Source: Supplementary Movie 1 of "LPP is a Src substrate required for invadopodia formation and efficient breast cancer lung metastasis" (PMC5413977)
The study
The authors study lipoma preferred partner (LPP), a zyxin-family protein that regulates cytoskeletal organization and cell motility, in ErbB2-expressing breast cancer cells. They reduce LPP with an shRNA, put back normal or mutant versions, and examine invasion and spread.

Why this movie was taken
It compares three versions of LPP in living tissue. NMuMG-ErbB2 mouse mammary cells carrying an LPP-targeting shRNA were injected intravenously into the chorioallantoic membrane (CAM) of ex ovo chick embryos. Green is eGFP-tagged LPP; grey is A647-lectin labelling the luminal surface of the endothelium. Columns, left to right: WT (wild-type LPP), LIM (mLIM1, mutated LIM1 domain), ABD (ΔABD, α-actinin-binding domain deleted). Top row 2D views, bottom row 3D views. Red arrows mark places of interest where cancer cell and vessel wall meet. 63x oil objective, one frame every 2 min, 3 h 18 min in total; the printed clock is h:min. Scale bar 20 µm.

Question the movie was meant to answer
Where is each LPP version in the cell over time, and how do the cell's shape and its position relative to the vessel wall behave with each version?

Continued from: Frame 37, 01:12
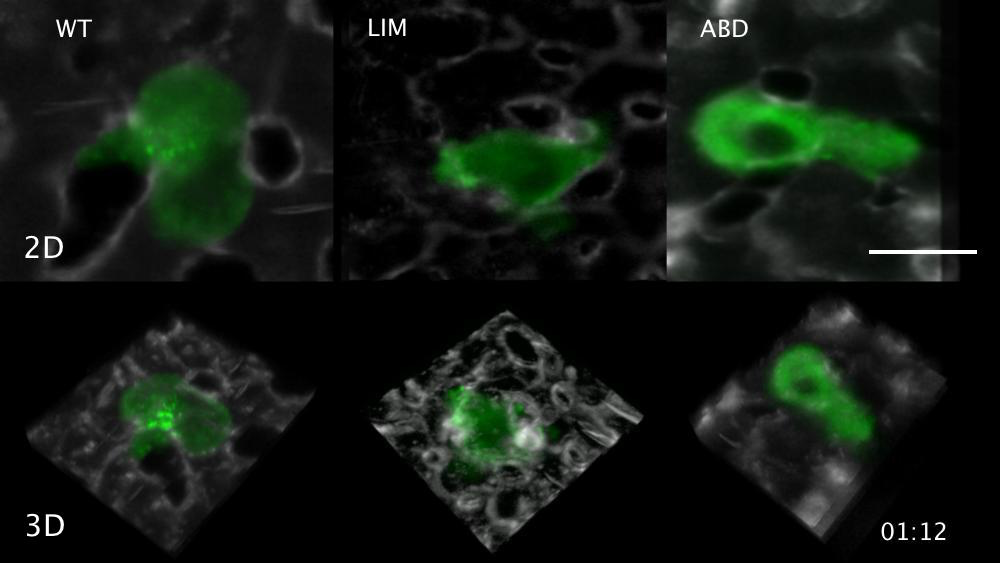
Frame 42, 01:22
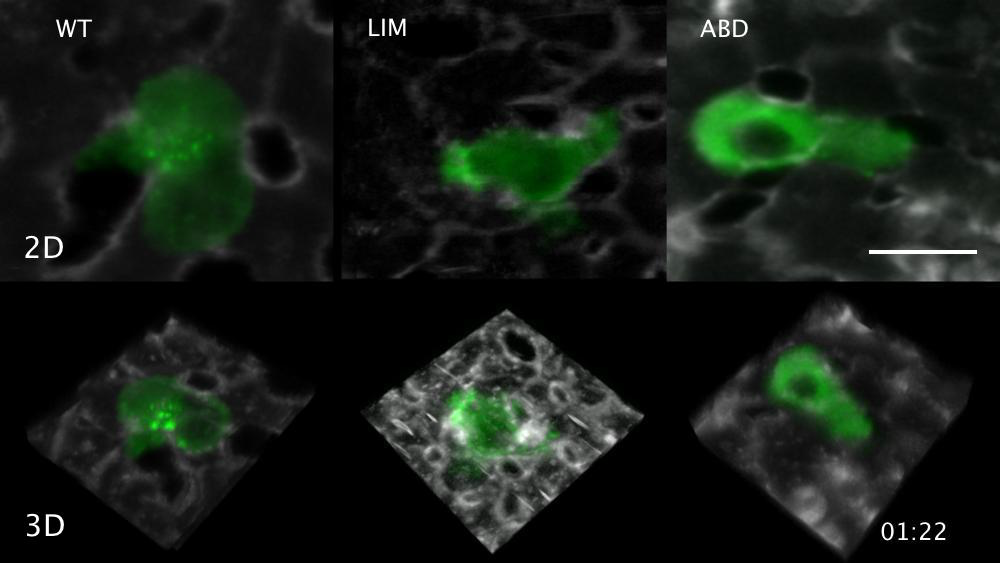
The cells remain arrested at the vessel wall. The mLIM1 cell's far extension, dim at 01:12, is again continuous with the body between 01:16 and 01:22, running past a lectin-bright body through a channel between islands. The same extension was already drawn out there from 00:40 to 01:04, so this is its return to focus rather than a new arm. Its route suggests spreading along the lumen rather than entry into stroma. LPP is also rich at the cell's opposite end.

The wild-type cell keeps its protrusion and the cluster of LPP puncta at its base. The dots spread slightly from a row into a looser group, perhaps local rearrangement or a small focal change. The lectin edge across the protrusion's base remains faint.

The ΔABD cell's arm dims relative to its rounded lobe, and a dark island appears around its tip, which gains no length. The tissue changes too, so depth is likelier than entry or retraction. The pale line at the waist persists, now with a clearer LPP brightness step across it; two cells or differing thickness could explain that.

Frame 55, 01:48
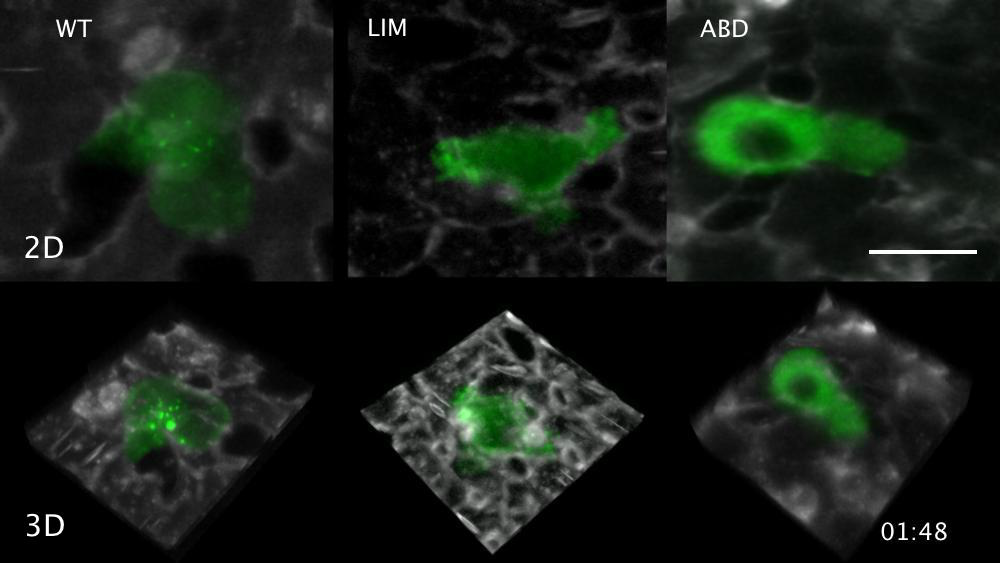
The wild-type cell broadens its foothold while its LPP puncta loosen from one tight cluster. Discrete dots spread through the cell body around the protrusion's base, with several large, bright ones in 3D by 01:48. This suggests that individual LPP sites move, merge or turn over while the region persists, so some could be vesicles after all. The protrusion thickens by roughly a third along its middle without gaining length, and focus softens too.

A strongly lectin-labelled round body appears beside this cell by 01:40, stays through 01:44 and is dimmer by 01:48. It is probably a host blood cell pausing in the lumen, though its identity is unproven.

The mLIM1 cell keeps its far arm in the channel, and the soft LPP patch below now joins the body, favouring an attached lobule over a shed fragment. Whether that lobule crosses endothelium remains unclear.

The ΔABD cell keeps diffuse LPP but shortens slightly: its tip draws back by about 2 µm, roughly half of it relative to the neighbouring island. The pale waist line fades, leaving the one-or-two-cell question open.

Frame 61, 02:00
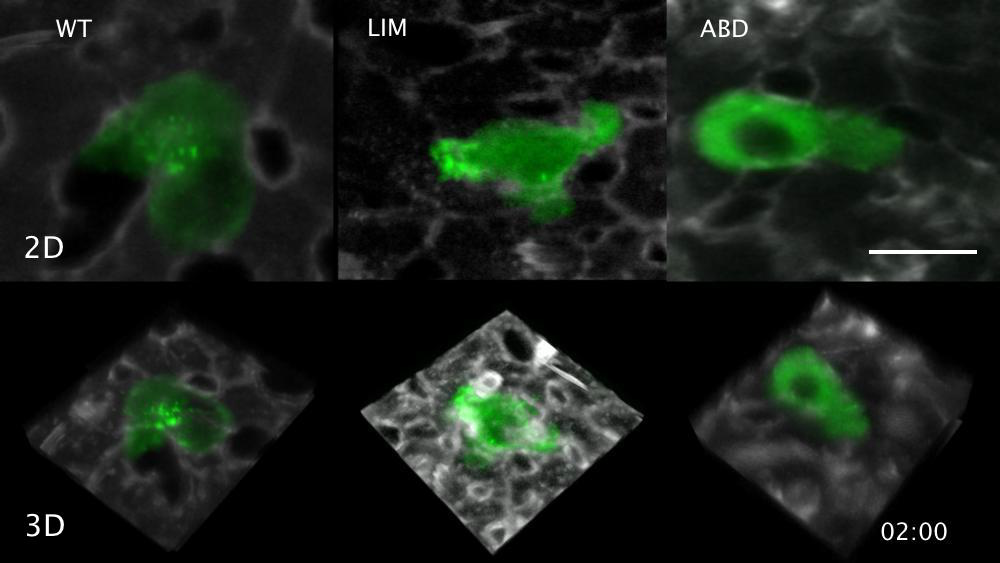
The wild-type cell gathers its LPP back into a compact group of many small dots beside the protrusion's base, so the loosening at 01:48 was temporary. Individual sites probably turn over or move while this region keeps recruiting LPP, although sharper focus by 02:00 also helps resolve the dots. The protrusion does not lengthen but keeps thickening, and the notch between it and the upper lobe fills, so the upper lobe is spreading along the island. The round lectin-bright body beside the cell fades from section by 01:54, fitting a host blood cell that moved on.

The mLIM1 cell's lower lobule dims around 01:54 and returns broadly joined to the body by 02:00, more like a depth change than retraction and regrowth. One or two small LPP dots appear near its base from 01:58, so the mutant may not be wholly unable to form foci. Nearby, comb-like lectin streaks probably come from blood cells moving during the scan, suggesting that flow continues around this arrested cell.

The ΔABD cell keeps diffuse LPP; its tip has not advanced and sits slightly farther from the island than an hour ago.

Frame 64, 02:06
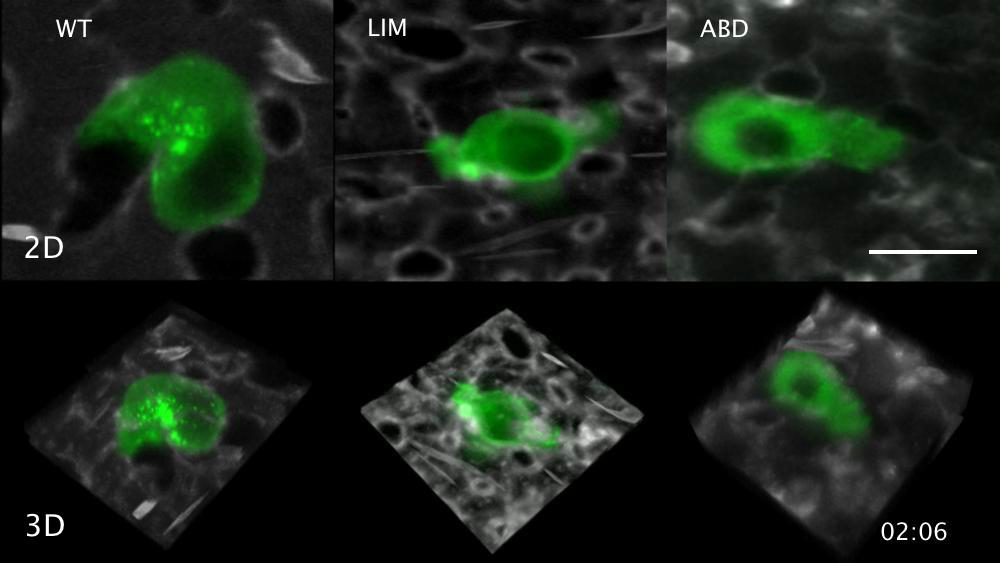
The wild-type cell now wraps the extravascular island. Its protrusion and upper lobe have merged into one broad wedge with a smooth upper margin, the lower lobe bends down the other side, and the lectin edge ends at the angle between them, leaving a wide gap where LPP-containing cytoplasm is continuous. Depth changed too, but this fits hours of spreading rather than one six-minute jump. The lower lobe contains a large LPP-poor area, probably the nucleus, and LPP puncta sit between it and the wedge, with several more down the edge beside the island. Diffuse and punctate LPP signal both brighten about 1.6-fold in one step while lectin does not, so this looks like an imaging or display change rather than LPP accumulation. If the dark area is the nucleus, the cell's bulkiest part remains behind its foothold.

The mLIM1 cell also reveals a probable nucleus ringed by LPP, while its lower lobule and small foci fade. Surrounding islands change too, favouring depth over retraction. Thin lectin streaks nearby fit blood cells moving during the scan.

The ΔABD cell keeps mostly diffuse LPP, with slight graininess in its arm, and its tip does not advance.

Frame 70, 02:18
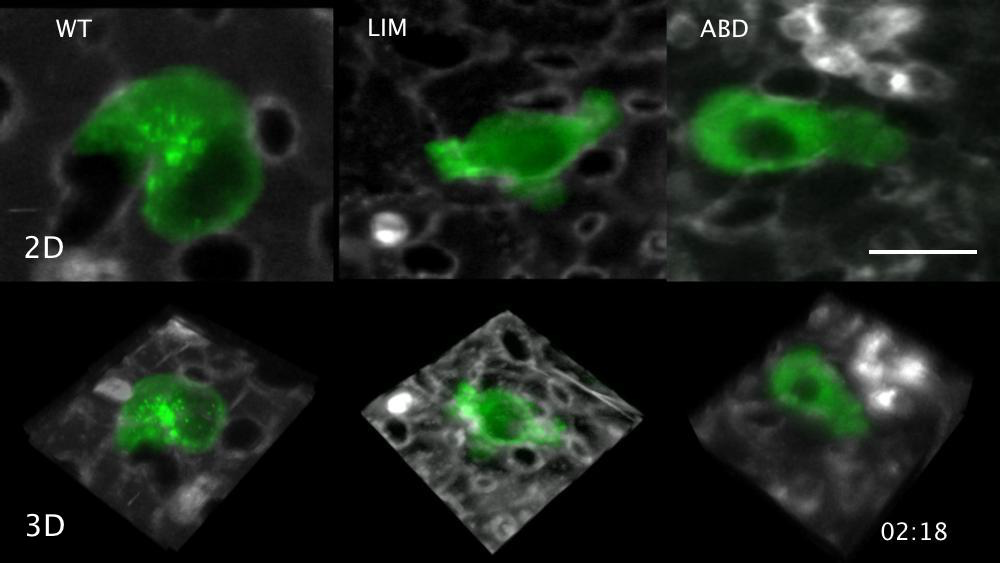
Host cells now pass or lodge beside the tumour cells, but no tumour cell crosses the vessel wall. Next to the ΔABD cell, one or two rounded, lectin-rimmed bodies by 02:12 give way to a row by 02:18, probably blood cells bunching in a neighbouring capillary. Another appears below the mLIM1 cell. The 3D views refresh only about every six minutes and the sections seem blended between updates, so gradual fading-in cannot show how fast these cells arrived; the same caution applies to earlier fades.

The wild-type cell keeps its protrusion along the island. Its LPP puncta soften, then return as a compact group between the protrusion and the probable nucleus, so recruitment to this region persists.

The mLIM1 cell's far arm and lower lobule both rejoin the body in section, supporting attached extensions moulded around islands.

The ΔABD cell's arm dims relative to its rounded lobe while nearby walls barely change, so it may be thinning slightly, though a small depth shift remains possible. Its LPP stays mostly diffuse and its tip stalled.

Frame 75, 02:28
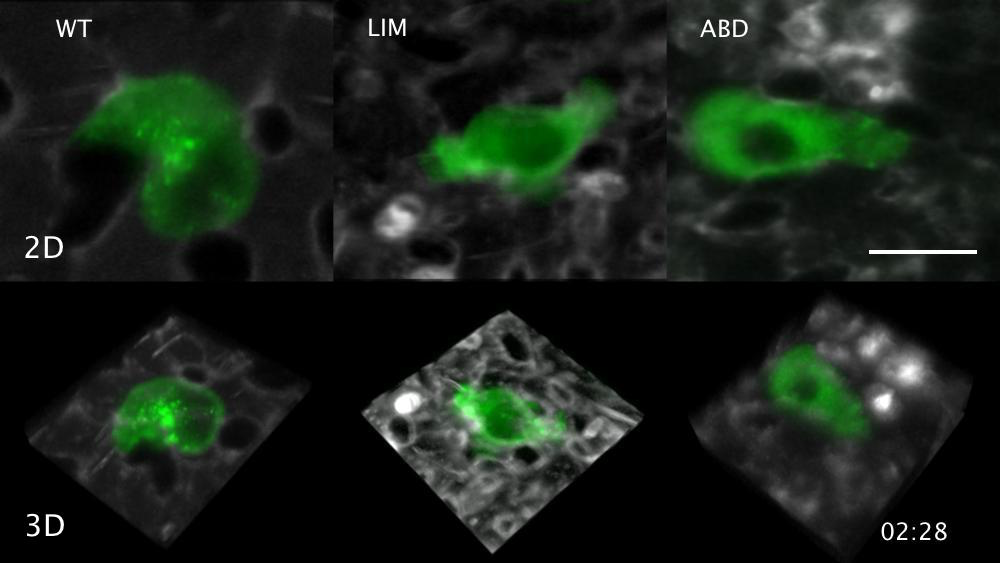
The ΔABD cell now shows a few small LPP foci along the margins of its arm, becoming distinct by 02:24 and still present at 02:28. Deleting the α-actinin-binding region therefore may not abolish focal LPP accumulation; the retained LIM domains could still target adhesion sites, although these dots could also be vesicles. The arm brightens again and joins the rounded lobe smoothly without its tip advancing, so the dimming at 02:18 was probably a depth change rather than thinning.

The wild-type cell keeps its protrusion and its stronger LPP cluster near the base, while a few faint dots appear in the lobe around the probable nucleus. The mLIM1 cell remains wedged between islands; its lower lobule softens along with nearby vessel walls, favouring a focal change.

Host cells continue to turn over around all three: the lectin-bright body beside the wild-type cell disappears from 3D, a rounded body appears near the mLIM1 cell, and the bunch beside the ΔABD cell loosens. These are probably circulating blood cells, passing tumour cells that remain arrested.

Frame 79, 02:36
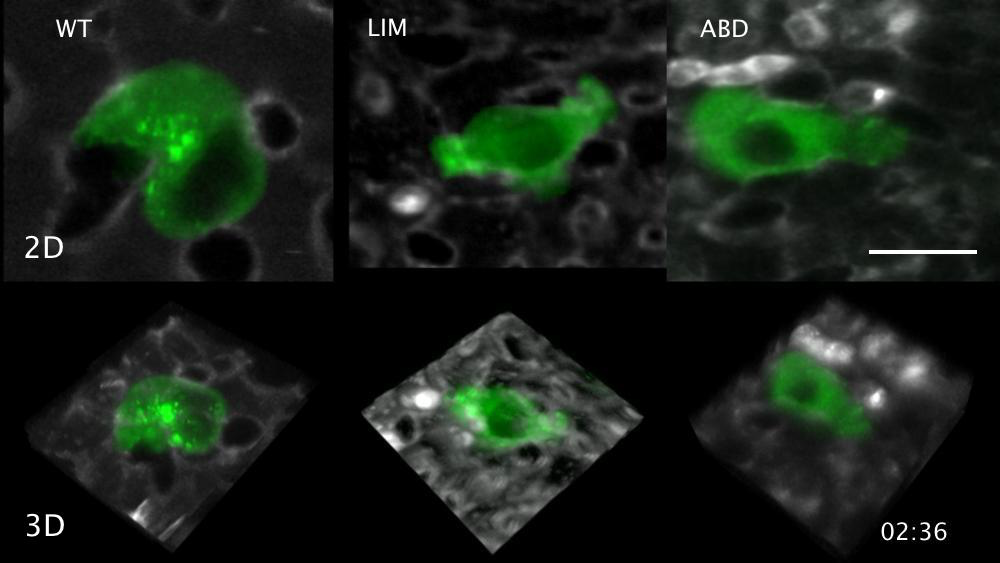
The wild-type cell keeps concentrating LPP at its foothold while its probable nucleus stays behind. With the section sharper by 02:36, LPP puncta form a compact group beside the protrusion's base and a string down the inner edge facing the island. The string seen at 02:06 is therefore back, favouring recurrent LPP recruitment along this contact. The LPP-poor area fills more of the lower lobe, probably because the plane cuts more of the nucleus. The protrusion gains no clear length.

The ΔABD cell's body broadens, bulging toward a file of elongated lectin-bright bodies that now lies along its rounded lobe. These are probably blood cells lined up in a narrow capillary. A second, compact lectin-bright body sits just beside the arm. The arm dims again, its foci are fainter but present, and its tip stays put.

The mLIM1 cell's lobules and far arm sharpen without moving, still fitted around islands. A lectin-bright mass seen near it in 3D from 02:30 is gone by 02:36, probably host cells in transit.

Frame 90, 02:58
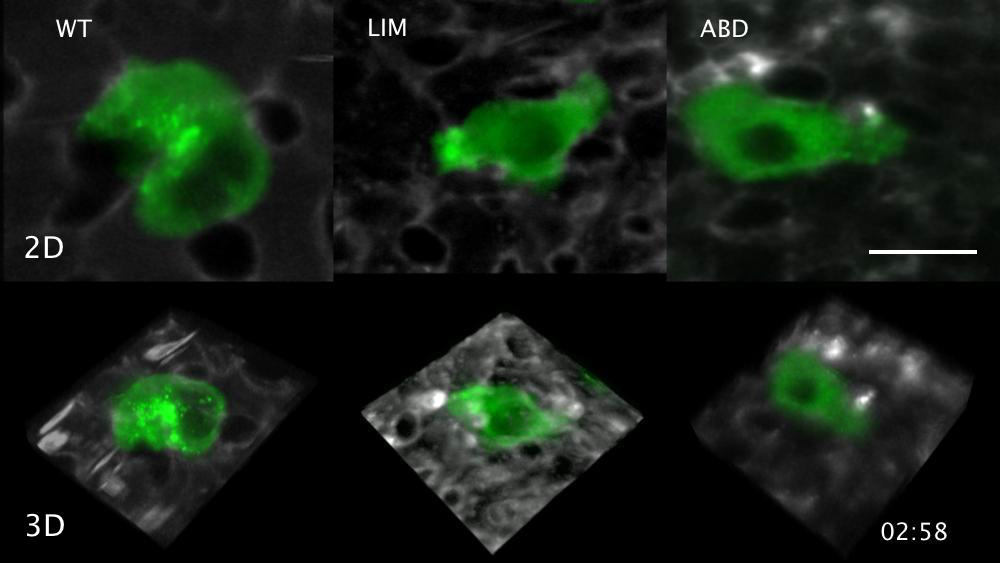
The wild-type cell still concentrates LPP at its foothold, but the cluster changes form. By 02:54 its larger dots line up as a short, bright streak between the protrusion's base and the probable nucleus, and the streak persists at 02:58. LPP sites may be merging or aligning along actin, but the whole cell's LPP signal also steps up at 02:54 without a change in lectin, so part of this is an imaging or display change. Hazy LPP signal appears over part of the adjacent island. This could be slight spreading, but depth could explain it; the protrusion gains no clear length and the nucleus stays behind.

The mLIM1 cell keeps its far arm and lobules between islands, without entering stroma. A second LPP-positive structure emerges at the edge of its volume by 02:42, probably a neighbouring tumour cell coming into view as the tissue shifts.

The ΔABD cell's broadened body now bulges distinctly toward the lectin-bright file, which breaks up beside it. The compact lectin-bright body moves against the arm, probably a host cell. Small LPP foci sharpen again along the arm, so they recur, and its tip remains stalled.

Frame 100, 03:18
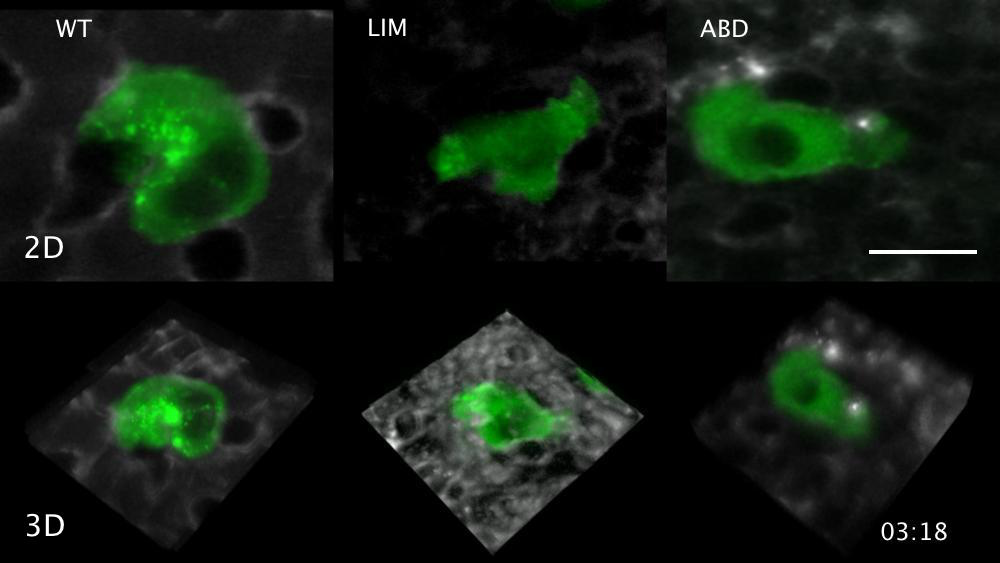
The movie ends with all three tumour cells still arrested, and only the wild-type cell clearly pairs a foothold beyond the vessel boundary with a strong LPP cluster. Its streak resolves by 03:18 into separate dots between the protrusion's base and the probable nucleus, with more along the inner edge facing the island. The streak was therefore probably neighbouring sites aligned or blurred together rather than a lasting fusion. Individual sites rearrange while recruitment to this region persists, but invadopodial identity remains unproven.

The mLIM1 cell's lower lobule broadens from 03:08 as its probable nucleus fades and surrounding walls dim, favouring a depth change over outgrowth. LPP looks grainy in its end lobules, so this mutant may retain some focal accumulation.

The ΔABD cell keeps its broad body and short arm. The arm dims without its tip advancing, and the compact lectin-bright body now overlaps the arm's margin, probably a host cell pressed against it. One large probable nucleus in the body and none visible in the arm favour a single cell. With one cell per version and no completed crossing, these differences in LPP distribution cannot establish differences in extravasation.

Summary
LPP links adhesion sites to actin. In this movie, tumour cells lodged in CAM capillaries test the endothelium while circulation probably continues around them. No cell body clearly crosses the wall by 03:18.

The wild-type cell starts with a short protrusion beside an extravascular island. Taking the 20 µm bar to apply to all columns, it lengthens from about 9 to 13 µm, mostly between 00:38 and 00:56, then stops lengthening, thickens from 01:40 and merges with the upper lobe into a wedge around the island by 02:06. The lectin edge crossing its base fades from 00:50 and does not return. LPP puncta persist near that base, loosen around 01:48, regroup by 02:00 and line the island-facing edge at 02:06 and 03:18. Its probable nucleus stays behind.

The mLIM1 cell elongates along the capillary from about 23 to 33 µm in the first hour and 37 µm by 02:12, with lobules between islands. The ΔABD cell starts elongated and two-lobed, shortens from about 46 to 40 µm by 02:00 and then broadens. Volumes are renewed only about every six minutes, and depth shifts contribute to these shape changes.

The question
The movie answers partly. Wild-type LPP is cytoplasmic plus strong puncta beside the protrusion and along its island contact, and that cell increasingly wraps the vessel boundary (00:00, 00:52, 02:06, 03:18). mLIM1 LPP is mostly diffuse, often enriched and grainy at the cell's lobed ends; that cell extends along the channels between islands without clear entry (00:10, 00:40, 00:52, 03:18). ΔABD LPP is mostly diffuse, with weak foci in the arm from about 02:12; its cell becomes more compact and its tip does not advance (00:00, 02:00, 03:18). One cell per version, changing depth, stepwise changes in display intensity and no completed crossing prevent attributing shape or position to the mutations. Puncta identity is untested.

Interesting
First, the wild-type cell's LPP region outlasts its individual dots, which rearrange between 01:10, 01:48 and 03:18. A persistent adhesive or invadopodial zone could keep recruiting LPP; vesicle clustering is an alternative. In other cells, LPP's LIM domains target it to focal adhesions (PMC546208). Confidence is moderate. Faster imaging with FRAP, plus cortactin, Tks5, paxillin and vesicle markers, would distinguish them.

Second, the lectin edge opens where the wild-type protrusion lengthens (00:44 to 00:56), yet the nucleus seems to remain behind the widening foothold (02:06, 03:18). The endothelium might part early and nuclear passage then limit crossing, or the cell may simply be wrapping a tissue pillar inside the lumen. Other tumour cells breach CAM endothelium with invadopodial protrusions, some of which retract (PMC6756237). Confidence is low. A nuclear label, an endothelial membrane marker, longer imaging and lamin A/C depletion would test this.

Third, both mutant cells change shape inside the vessel. The mLIM1 cell spreads along the lumen, so this version does not prevent protrusion. The ΔABD tip and the neighbouring island move toward the cell body together by 5 to 6 µm before 02:00, with only about 1 µm of retreat from the island. The arm could be pulling on tissue it still holds, or the tissue could be drifting or compressing the cell. Confidence is low. Drift-corrected volumes across many cells, with a membrane label, an actin reporter and laser severing of the arm, would tell.

